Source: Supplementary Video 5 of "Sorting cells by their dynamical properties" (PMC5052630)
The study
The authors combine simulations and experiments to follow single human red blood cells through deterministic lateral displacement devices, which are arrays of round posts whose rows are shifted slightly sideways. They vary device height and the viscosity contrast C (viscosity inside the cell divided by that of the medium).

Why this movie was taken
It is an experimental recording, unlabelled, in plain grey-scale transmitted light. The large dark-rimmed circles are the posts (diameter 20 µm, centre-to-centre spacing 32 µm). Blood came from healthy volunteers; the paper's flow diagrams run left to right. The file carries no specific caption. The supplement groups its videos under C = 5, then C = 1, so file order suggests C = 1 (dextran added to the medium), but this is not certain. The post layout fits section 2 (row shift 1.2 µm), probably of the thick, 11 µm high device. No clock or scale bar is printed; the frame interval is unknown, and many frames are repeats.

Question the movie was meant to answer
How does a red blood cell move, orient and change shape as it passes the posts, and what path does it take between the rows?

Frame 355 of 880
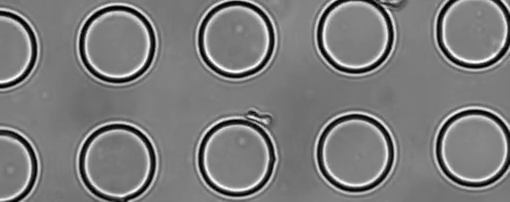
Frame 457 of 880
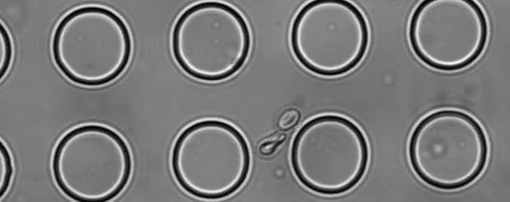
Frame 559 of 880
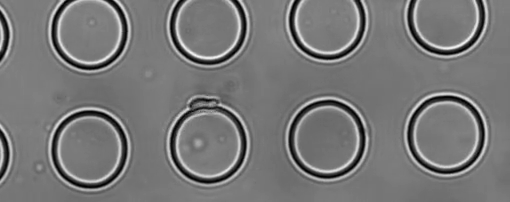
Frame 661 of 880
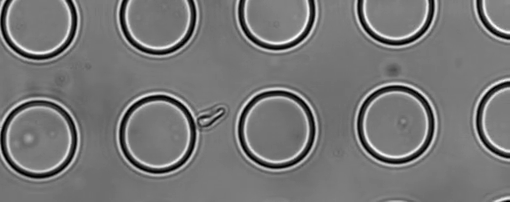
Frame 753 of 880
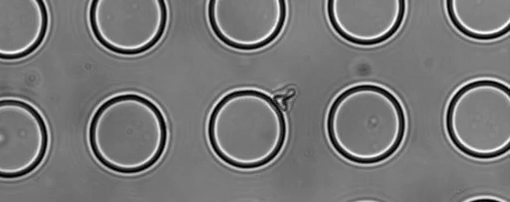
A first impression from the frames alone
The bumping cycle lengthens almost post by post, which looks like slowing toward a dividing streamline rather than a fixed orbit. Seen: the cell returns to the same place on the upstream side of successive posts near frames 346, 369, about 410, 461-472, 530, 599, about 689 and 783. The cycles therefore last roughly 25, 40, 55-60, 70, 70, 90 and 95 frames. The notes treat the orbit as settled, with one late delay, but this sequence looks progressive. A smooth oval cell still covers about one post per 20-23 frames at 461-507, so bulk flow had not fallen to match by then. Known: transit past a stagnation point grows sharply as a path nears the streamline ending on the post. Inference: the cell may be creeping toward the boundary between bumping and crossing, or converging on a wall-limited slow orbit. After about frame 510 no other cell serves as a flow reference, so falling flow or added repeated frames could explain the last lengthening.

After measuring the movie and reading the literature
Blood cell slows as it meets posts
One red blood cell drifting sideways into a row of posts took several times longer per post than a rounder cell in the same row; its path then stopped changing but it kept slowing, for a reason the movie cannot settle.

A red blood cell in a deterministic lateral displacement array either slips between posts or bumps along one row. The first reader saw a bumping cell take longer at nearly every post and suggested it was creeping toward the boundary between bumping and crossing.

Limits first. This is one cell. After frame 521 nothing else reports fluid speed, and neither the cell's height nor raw timestamps are available.

The lengthening is real. Relative to the posts, the periods from post 27 are 25, 30, 49, 58, 72, 72, 104 and about 91 frames. They belong to a longer event: mid-lane the cell took 10-11 frames per post, then drifted sideways into the lower row.

Up to about frame 500 the change is particular to this cell. One rounder cell in the same row keeps 18-22 frames while the tracked cell goes from about 30 to 60-70. The tracked cell swings steadily deeper into the space between posts, from 1.84 to 1.91 lattice units, and the share of time spent there rises. The paper's one C=1 simulated cell does the same and then fluctuates without crossing, with time between posts following depth (r=0.97). The C=5 simulation also lengthens, but crosses, so lengthening alone does not predict crossing. One measurement goes against path depth as the whole cause: time over the post top also rose, from 6 to 11.5 frames at unchanged clearance, while the rounder cell's did not.

After frame 500 depth stops increasing, yet time over the top goes on rising, from 10.75 at post 30 to 20.5 at post 35. Its proportion to time between posts has no clear trend, though the two do not scale exactly. In the simulated plateau top time stays at 23-27 frames. So a stagnation approach does not account well for the late part. Falling flow or altered playback would; but because this cell had already slowed at the post top on its own, a change in the cell, such as drifting toward the floor or ceiling, is nearly as likely. No exact repeats were found among the alternate frames decoded.

The paper plots paths in space, with no transit time in the parts read. Slowing near a dividing streamline is established, and size-dependent velocity in slanted post arrays has been modelled.

Verdict: observation confirmed; interpretation fits the entry stage in part and is not supported for the late stage, whose cause stays open. By-product: the measured row shift, about 1.3 um, is nearer section 2 than the section 4 named in the supplement.

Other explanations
Creep toward the dividing streamline ending in a crossing. For: seen in the C=5 simulation (57, 85, 142, 183 frames, then crossing); depth did increase to post 31. Against: no depth trend afterwards in 5 posts, slowing also at the post top, no crossing by frame 879; the C=1 simulation plateaus at similar depth (1.80-1.91). As cause of the late lengthening ~10%.
Fixed orbit at constant flow explaining everything: against, top time doubles with no change in clearance; ~10%.
Cell moving toward floor or ceiling: slows every phase; not excluded, height unmeasured; ~25%.
Sticking to posts (dextran): smooth motion and a continued shape cycle argue against; not excluded; ~10%.
Repeated frames: no exact duplicates among kept frames, but only alternate frames were available; changed playback rate remains possible.
Encounter with B near frame 449: period had already reached 49 (frames 382-432), so not the origin; a lasting effect on A's later orbit is untested.
Tracking or camera artefact: positions are in post coordinates; frames 447-459 (merged cells) and 803-805 (camera jump) were removed; a cut at 803-805 could alter the post-34 time.

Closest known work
Nearest opened: the source PMC5052630 itself (same array and displacement mode; growing swing before lane swap plotted in space; its simulation videos contain the slowing) and PMC12177873 (opened at passages, a check: hydrodynamic chromatography with DLD; velocity magnitude and direction depend on particle size in a slanted post lattice; populations in a model, not post-by-post timing). Left as new: only the post-by-post timing of one deforming cell against a neighbour in the same row. Not opened: PMC6630740 (2D RBC DLD simulation), PMC11480766 and PMC13351919 (RBC lingering at bifurcations), PMC8303182 (RBC shape in obstacle arrays). Slowing near a stagnation streamline is established fluid mechanics.

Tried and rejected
Ring matching with full posts only failed; unit-cell background subtraction gave many false blobs, replaced by a local median in post coordinates. Mid-lane kymographs showed the cells and streaks parallel to the field edges (camera-fixed dust), no flow tracer. Stokes/Hele-Shaw scaling as a flow meter: whole-cycle values for A were 0.038-0.043 at posts 27-29, near B (0.036-0.040), then 0.028-0.0265 at posts 30-31 versus B 0.030-0.033, then down to 0.0128 at post 35; suggests path explains most but not all of the early gap. It gave nonsense for cell C and is unreliable for a large cell near posts, so it is not relied on. B's automatic track jumped to A after ~450 and was redone. Early oval track S is contaminated at posts 7-8 and 10. First simulation tracker failed, fixed in a check. Final trend fits in a check failed and were not used.

